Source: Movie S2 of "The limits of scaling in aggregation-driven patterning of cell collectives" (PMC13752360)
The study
The authors dissociate tailbud and posterior presomitic mesoderm (PSM) from E9.5–E10.5 mouse embryos, culture the cells on fibronectin-coated areas of defined size, and use live imaging, drugs and modelling to study how spatial patterns of the posterior marker Brachyury (T) arise and depend on system size.

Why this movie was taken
It is the first part of a drug treatment and washout experiment. Cells are in JLY (jasplakinolide, latrunculin A and Y-27632), a mix that acts on the actin cytoskeleton, added at dissociation. This file covers only the period in the drug; washout follows the last frame. There is no untreated control in this file. Single panel, one well, one confocal z-slice (3 of 13). T reporter is blue; H2B-mCherry, marking all nuclei, is gray. The clock shows minutes after dissociation, from 51 to 321 min, one frame every 5 min. Scale bar 100 µm.

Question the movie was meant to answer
How do the positions of the cells and the distribution of T reporter signal behave over time in JLY?

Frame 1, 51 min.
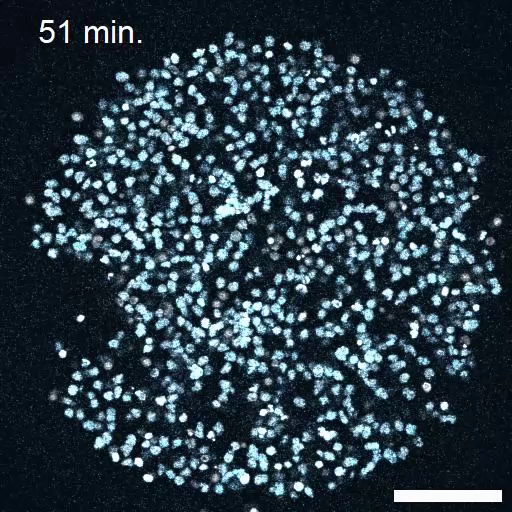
These are progenitors from the mouse tailbud and posterior PSM, dissociated and confined to a fibronectin-coated disc. In the embryo, Wnt and FGF signalling keeps T on in the posterior, and T falls as cells mature anteriorly. The cells there are also motile, so a pattern of T could arise in two ways: T-high and T-low cells could move and sort, or cells could change T expression where they sit. JLY helps separate these. Jasplakinolide stabilises actin filaments, latrunculin A sequesters monomers and Y-27632 blocks ROCK, which drives myosin contractility, so together they should stall protrusion and contraction while leaving transcription largely possible.

At 51 min the population is mixed and unpatterned. T reporter is present in most nuclei, with T-low nuclei, showing mainly H2B, scattered singly or in small groups from centre to rim, and no clear T-rich domain. The cells have not compacted: nuclei are spaced across a disc roughly 430 µm wide, with small clumps, open gaps and a largely empty bay at one edge, probably from uneven seeding. A few small, intensely H2B-bright nuclei are probably condensed, either dying or mitotic. One frame cannot show whether movement has stopped, but these gaps and clumps will serve as landmarks.

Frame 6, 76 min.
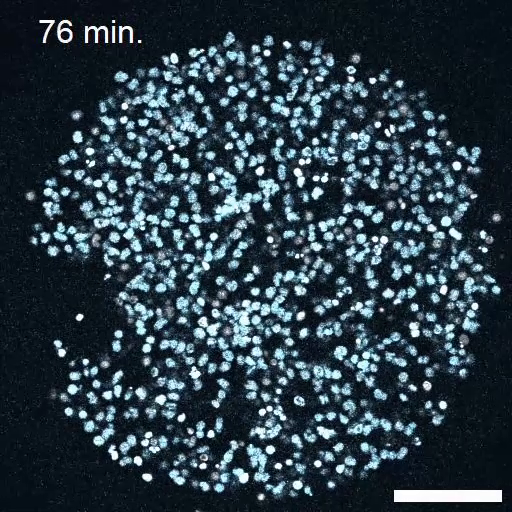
JLY appears to be holding the population in place: over 25 min the cells neither spread, compact nor sort. The central clumps and larger interior gaps persist, no cells close the bay, and nuclei shift by a median of only about 1.3 µm, far less than a nuclear diameter. With actin turnover and ROCK-driven contractility blocked, cells probably lack the protrusive and pulling forces needed to crawl or draw neighbours together. The small, uncoordinated shifts could be passive settling or residual motility; without a control in this file, the drug's contribution cannot be measured here.

One cell near the rim nevertheless goes through mitosis. Its chromatin lines up as a bar at 56–66 min and by 71 min has split into two matching sets about 12 µm apart, still apart at 76 min. Spindles pull chromosomes with microtubules, which JLY does not target, so a cell that cannot crawl can still reach anaphase.

T reporter remains in most nuclei, with T-low cells still scattered among them and no T-rich domain. Early stasis does not rule out patterning by expression change, because reporter synthesis and decay may take longer than this.

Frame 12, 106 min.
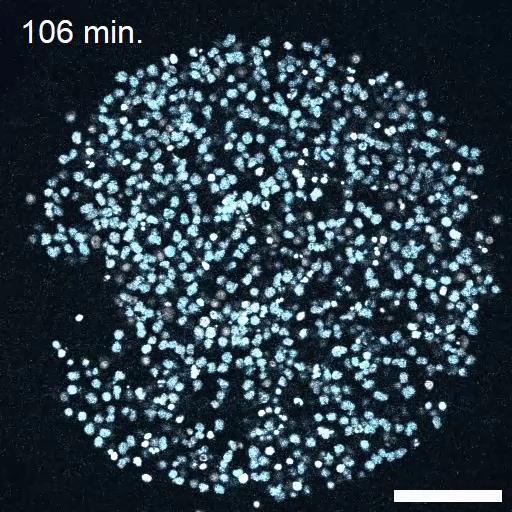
JLY-treated cells remain locally trapped, and the cell that divided near the rim now seems unable to finish: its two chromosome sets, apart at 76 min, re-expand as T-positive nuclei by 81–91 min but move back together, and touch by about 96 min. Normally an actomyosin ring cleaves the cell between the sets. With an actin-depolymerising toxin in HeLa cells, chromosomes segregate normally but most cells end with two nuclei in one cytoplasm (PMC6525181). The return fits such a failure, though no membrane is marked here.

A different change, more like death, occurs beside the upper central clump. There a T-low nucleus shows a brighter chromatin edge at 91–96 min, breaks up at 101 min and is reduced to small compact bars by 106 min, without first forming a single metaphase bar.

The bay stays open, and the few loose cells at the rim that shift have moved only about 5–8 µm since the start, without a shared direction. A diagonal file near the centre breaks up and the adjoining clump loosens into rounder nuclei; loss of cortical tension or settling through the slice could explain this. T reporter remains broadly on and mixed, with no clear regional gain or loss.

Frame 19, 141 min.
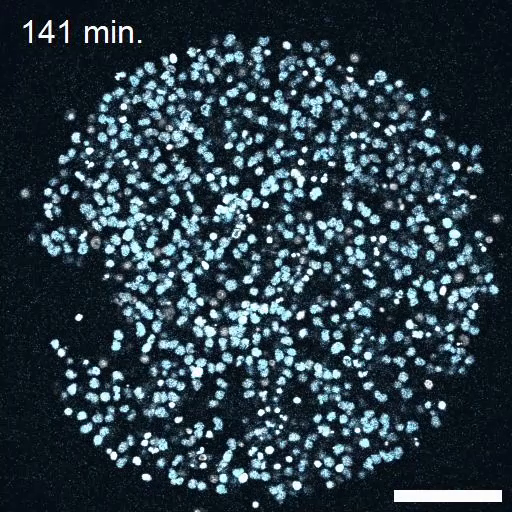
The population still fails to organise: after 90 minutes on record, JLY-treated cells hold their overall arrangement while neighbours jostle locally, and the jostling is slowing. Nuclei now shift by a median of about 1 µm in 25 min, a little less than at the start, as expected if dissociated cells are settling rather than regaining motility. The bay stays open and its lone cell has barely moved. One loose cell outside the rim moves outward by roughly 7 µm, mostly in one step around 126–131 min, and its neighbours do not follow.

A second division behaves like the first. Toward the rim, a chromatin bar at 116–126 min splits into two sets about 9 µm apart at 131 min, and the sets are back in near contact by 141–146 min. A cell near the bay side of the disc has a metaphase-like bar at 141 min.

Beside the upper central clump, the T-low nucleus that collapsed by 106 min is still a pair of bright bodies, as expected of a dead cell. Another T-low nucleus in the same file sharpens into an H2B ring over 136–141 min, possibly chromatin gathering at the nuclear edge before death. T reporter shows no clear regional gain or loss, so neither sorting nor local switching is yet producing a pattern.

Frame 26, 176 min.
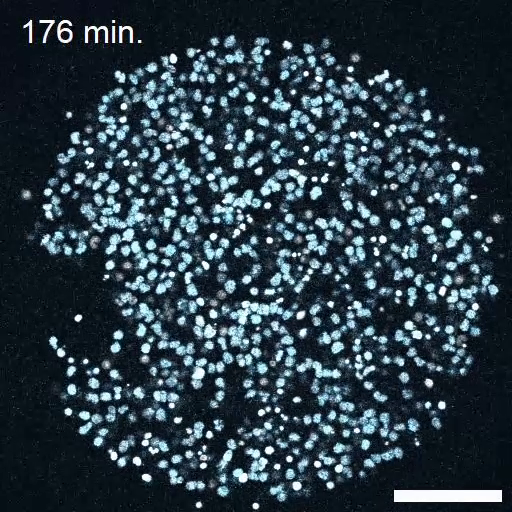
JLY-treated cells keep dividing their chromosomes but fail to keep the two sets apart. At least five cells show it in this interval: their chromatin bars split at 151–166 min into paired masses roughly 7–14 µm apart, and in each case the masses swing back into contact within about 10–15 minutes, then begin to re-expand together. Microtubule-driven anaphase is thus proceeding, while the actomyosin furrow that should separate daughters probably is not; without a membrane marker, failed cytokinesis is an inference.

Death looks different. Beside the upper central clump the H2B ring lasts until about 156 min, then by 161–166 min collapses into compact bright bodies that stay condensed through 176 min. In other cells, apoptotic chromatin often gathers at the nuclear edge before collapsing in this way. The T-low nucleus next to it shrinks into another compact body over the same period. With the pair left by the nucleus that collapsed around 101–111 min, the row now holds the remains of three neighbouring T-low cells. Dissociation stress or the drug could be the cause.

The bay stays open and its lone cell barely moves. T-reporter-positive cells remain mixed with T-low cells, so more than two hours in JLY have produced no visible sorting or regional switching.

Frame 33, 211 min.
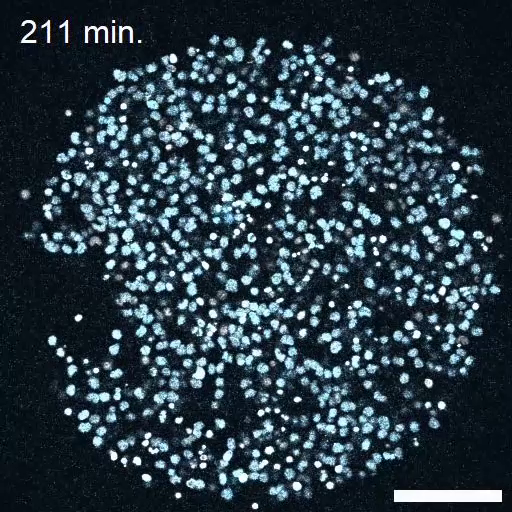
Cells still enter and leave mitosis without separating. In the file trailing from the lower central clump, a chromatin bar present at 171–181 min splits by 186 min into two parallel sets about 10 µm apart; by 191 min they are moving back, and by 196–211 min they form one V-shaped mass. Another cell, nearer the rim, splits at 206 min. The rapid return suggests that no furrow holds the sets apart under JLY.

Beside the lower central clump, an unusually large H2B ring keeps its shape from about 181 to 206 min and by 211 min has collapsed into two or three unequal bright lobes lying against each other. Mitotic chromosomes can also look ring-like end-on, so this is not certain, but the lack of two matching sets favours death. The broken-looking chromatin immediately beside it belongs to a separate nucleus that is just condensing. A smaller ring forms by 196–201 min next to the earlier dead cells' bodies, which remain in place.

The bay and its lone cell stay put. T reporter stays mixed with no regional change. A small speckled patch in the upper clump, visible since about 140 min, now carries more T reporter but little H2B; it is perhaps material from damaged cells, too small and irregular to count as a T domain.

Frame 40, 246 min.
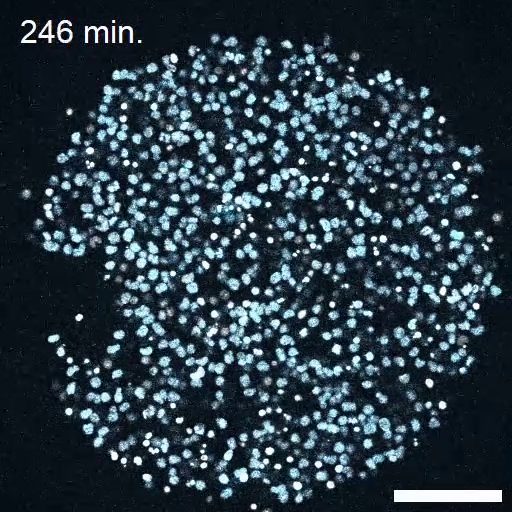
The JLY-treated population stays locked in its unsorted layout after more than three hours on record, while divided cells recover nuclei without separating. Of the divisions in this interval, one at the upper clump (216 min) and another toward the rim (236 min) bring their chromosome sets back together within about 5–10 minutes. The cell that split at 186 min has by now re-expanded its V-shaped chromatin into a long, speckled, T-positive nucleus or a touching pair. It has left mitosis alive and kept its T reporter, probably with two genomes in one cell.

Dead cells do not re-expand. The lobes beside the lower central clump draw into a tighter, bright mass, which supports death there. Its neighbour instead forms a bar at 216–231 min and opens again by 241–246 min, as after mitosis. The small ring beside the earlier dead cells becomes a cap at 216–221 min and one compact ball by 226 min, without fragmenting. The older row of bodies has barely changed in about 85 minutes. In mouse blastocysts, neighbours engulf dying cells with actin regulators such as RAC1 (PMC8085119), so JLY may block clearance as well as crawling.

The bay stays open with its lone cell in place. T reporter stays mixed; the T-rich, H2B-poor patch persists without spreading and looks slightly dimmer by 246 min.

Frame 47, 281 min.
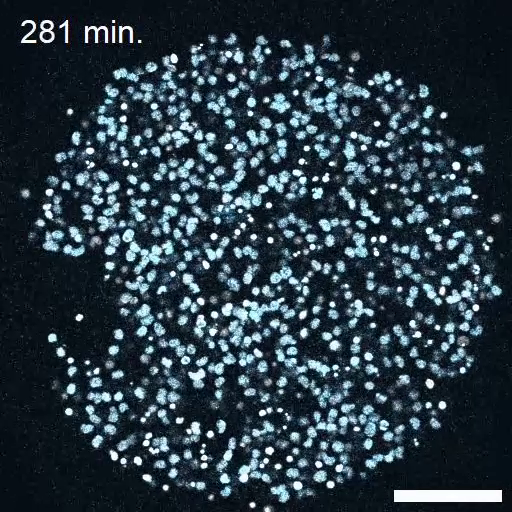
H2B rings in this population turn out not to have a single meaning. Toward the rim, a lobed ring lasts from about 256 to 271 min, then at 276 min gives two matching sets roughly 10 µm apart, which touch again by 281 min. That is a cell in early mitosis seen end-on, followed by anaphase and failed separation. Another division, in the upper part of the disc, splits at 261 min and is back in contact by 266–271 min. Ring shape alone therefore cannot diagnose death; what follows it can.

Two smoother rings near the lower central clump are still undecided. One lies next to the second dead cell's remains and is clear by 261–271 min; the other lies below the clump, where chromatin gathers at the nuclear edge from about 256 min. Both are unbroken at 281 min. The row of bodies beside the upper clump remains about two hours after the last of them formed, so clearance still looks stalled.

Living cells exchange contacts only locally, with the bay open and its lone cell in place. T reporter remains on in most nuclei and mixed with T-low cells. Nearly four hours without sorting or regional switching is compatible with a need for movement, but reporter persistence could hide a recent fall in T transcription, and actin drugs can alter signalling too.

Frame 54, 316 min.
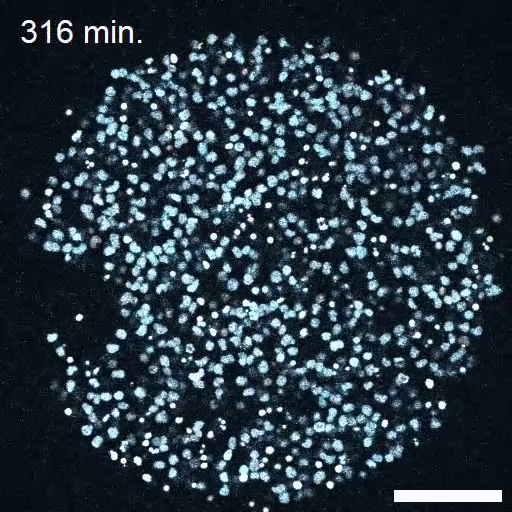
Several nuclei resolve their rings into death as drug exposure nears its end. Both smooth rings near the lower central clump collapse together at 286 min into two or three compact bodies, which stay condensed through 316 min. A third ring, toward the rim, closes into two lobes at 286 min and one bright ball by 311 min. None of these re-expands, which separates them from the mitotic ring seen earlier. Two further rings are unresolved: one below the lower central clump from about 286 to 316 min, and one toward the rim that becomes clear over 301–316 min.

Division continues alongside. At the outer edge, a chromatin bar at 296–306 min has moved apart by 311 min, though only one set is sharply in the slice. To one side of the first dead cells' bodies, a compact bar at 306–311 min becomes two pieces about 7 µm apart at 316 min, probably the start of anaphase.

The population remains unsorted. The bay stays open around its stationary lone cell, and living neighbours shift only locally. T reporter remains mixed from centre to rim, and the T-rich, H2B-poor patch has faded further, which fits residual material rather than a domain. The lack of pattern fits a requirement for movement; washout would test whether these cells can still organise.

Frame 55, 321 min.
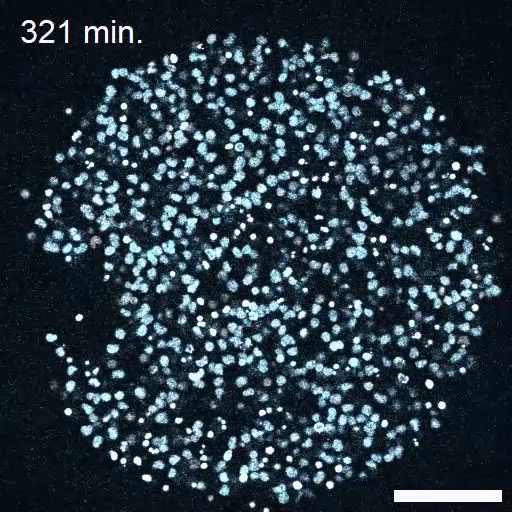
A JLY-treated cell completes chromosome segregation in the last frame. Beside the first dead cells' fragments, the chromatin bar of 306–311 min is now two compact, matching masses about 12 µm apart, up from 7 µm at 316 min, as expected of anaphase driven by microtubules. Earlier divisions in this well reached a similar separation and then fell back into contact, usually within 5–15 minutes, and the sets at the outer edge appear to be back together already, at 321 min. This cell will probably also fail to cleave, but its fate lies beyond the record.

Elsewhere, a T-reporter-positive nucleus beside a condensed one goes from speckled to a sharp, smooth H2B ring within 5 minutes. Smooth rings like this one collapsed into condensed bodies, whereas the one that led to anaphase was lobed, so early apoptosis is likelier but not certain.

The population ends drug exposure with its bay open, its outline almost unchanged and T reporter still mixed. T reporter has dimmed slightly and in all zones of the disc, which bleaching or focus could explain. Over 270 minutes cells enter mitosis and die but do not visibly sort, consistent with patterning needing actin-dependent movement; without a control or the washout in this file, that remains an inference.

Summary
In the embryo, Wnt and FGF signalling maintains T in motile tailbud and posterior PSM cells, so T patterns could form by cell sorting, by local changes in expression, or both. JLY targets actin turnover, and its Y-27632 blocks ROCK-driven contractility, so cells should lose the forces for crawling, compaction and cleavage. At 51 min the dissociated cells are uncompacted, and T-high and T-low cells are mixed throughout the disc. Through 321 min they keep this layout: the bay stays open, its lone cell moves by about 1 µm, and nuclei that can be followed throughout shift by a median of about 3 µm. No T domain appears.

Individual nuclei remain active. At least a dozen cells, from 71 min onward, split a chromatin bar into two sets that come back into contact, usually within 5–15 minutes, and can re-expand as T-positive nuclei. The last clear anaphase, at 316–321 min, is still open when the file ends. Other nuclei die: three neighbouring T-low cells beside the upper clump collapse between about 101 and 166 min, and several more follow, some after an H2B ring. Their condensed bodies persist.

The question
Cells in JLY stay close to their starting positions, and T reporter stays mixed from centre to rim. The 51, 106, 211, 281 and 321 min frames show this: the bay and its lone cell are fixed landmarks, disc area changes by about 1%, and no T-rich or T-low region forms. T reporter dims by roughly a tenth relative to total nuclear signal, in all zones, which bleaching or focus could explain. Nuclei shift by a median of about 1 µm in 25 minutes. The paper's other movies give context: the same well later after washout moves about 3–4 µm in 25 minutes, and untreated cells at least about 5 µm, with T-rich and T-poor areas emerging over the following hours. The movie answers the descriptive question clearly at population scale.

It only partly addresses mechanism. The result and its recovery fit patterning that needs actin-dependent movement, but JLY may also alter signalling, a stable reporter could hide falling transcription, and the untreated movie is a different culture and slice.

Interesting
First, chromosome sets separate by about 7–14 µm and then return, for example at 71–96, 186–196 and 276–281 min. Cytokinesis probably fails without actomyosin, as with an actin-depolymerising toxin in HeLa cells, where chromosomes segregated but about 90% of dividing cells became binucleate (PMC6525181). The return is clear in many cells; failed cleavage is inferred. Membrane and tubulin labels would test it, and would show whether cells patterning after washout are binucleate.

Second, H2B rings have two fates. Smooth rings collapse within about 5–10 minutes into bodies that stay condensed (161 and 286 min), probably apoptosis; a lobed ring at 256–271 min instead leads to anaphase. Confidence is moderate, from few cells in one slice. Caspase-3 reporters and full z-stacks, with and without JLY, would separate the two and show whether the drug raises death.

Third, dead cells' bodies beside the upper clump remain for about 155–210 minutes. Neighbours may be unable to engulf them without actin remodelling. Persistence is clear, but the cause is uncertain because normal clearance time here is unknown. Membrane-labelled neighbours and a pH-sensitive corpse dye, before and after washout, could show engulfment.

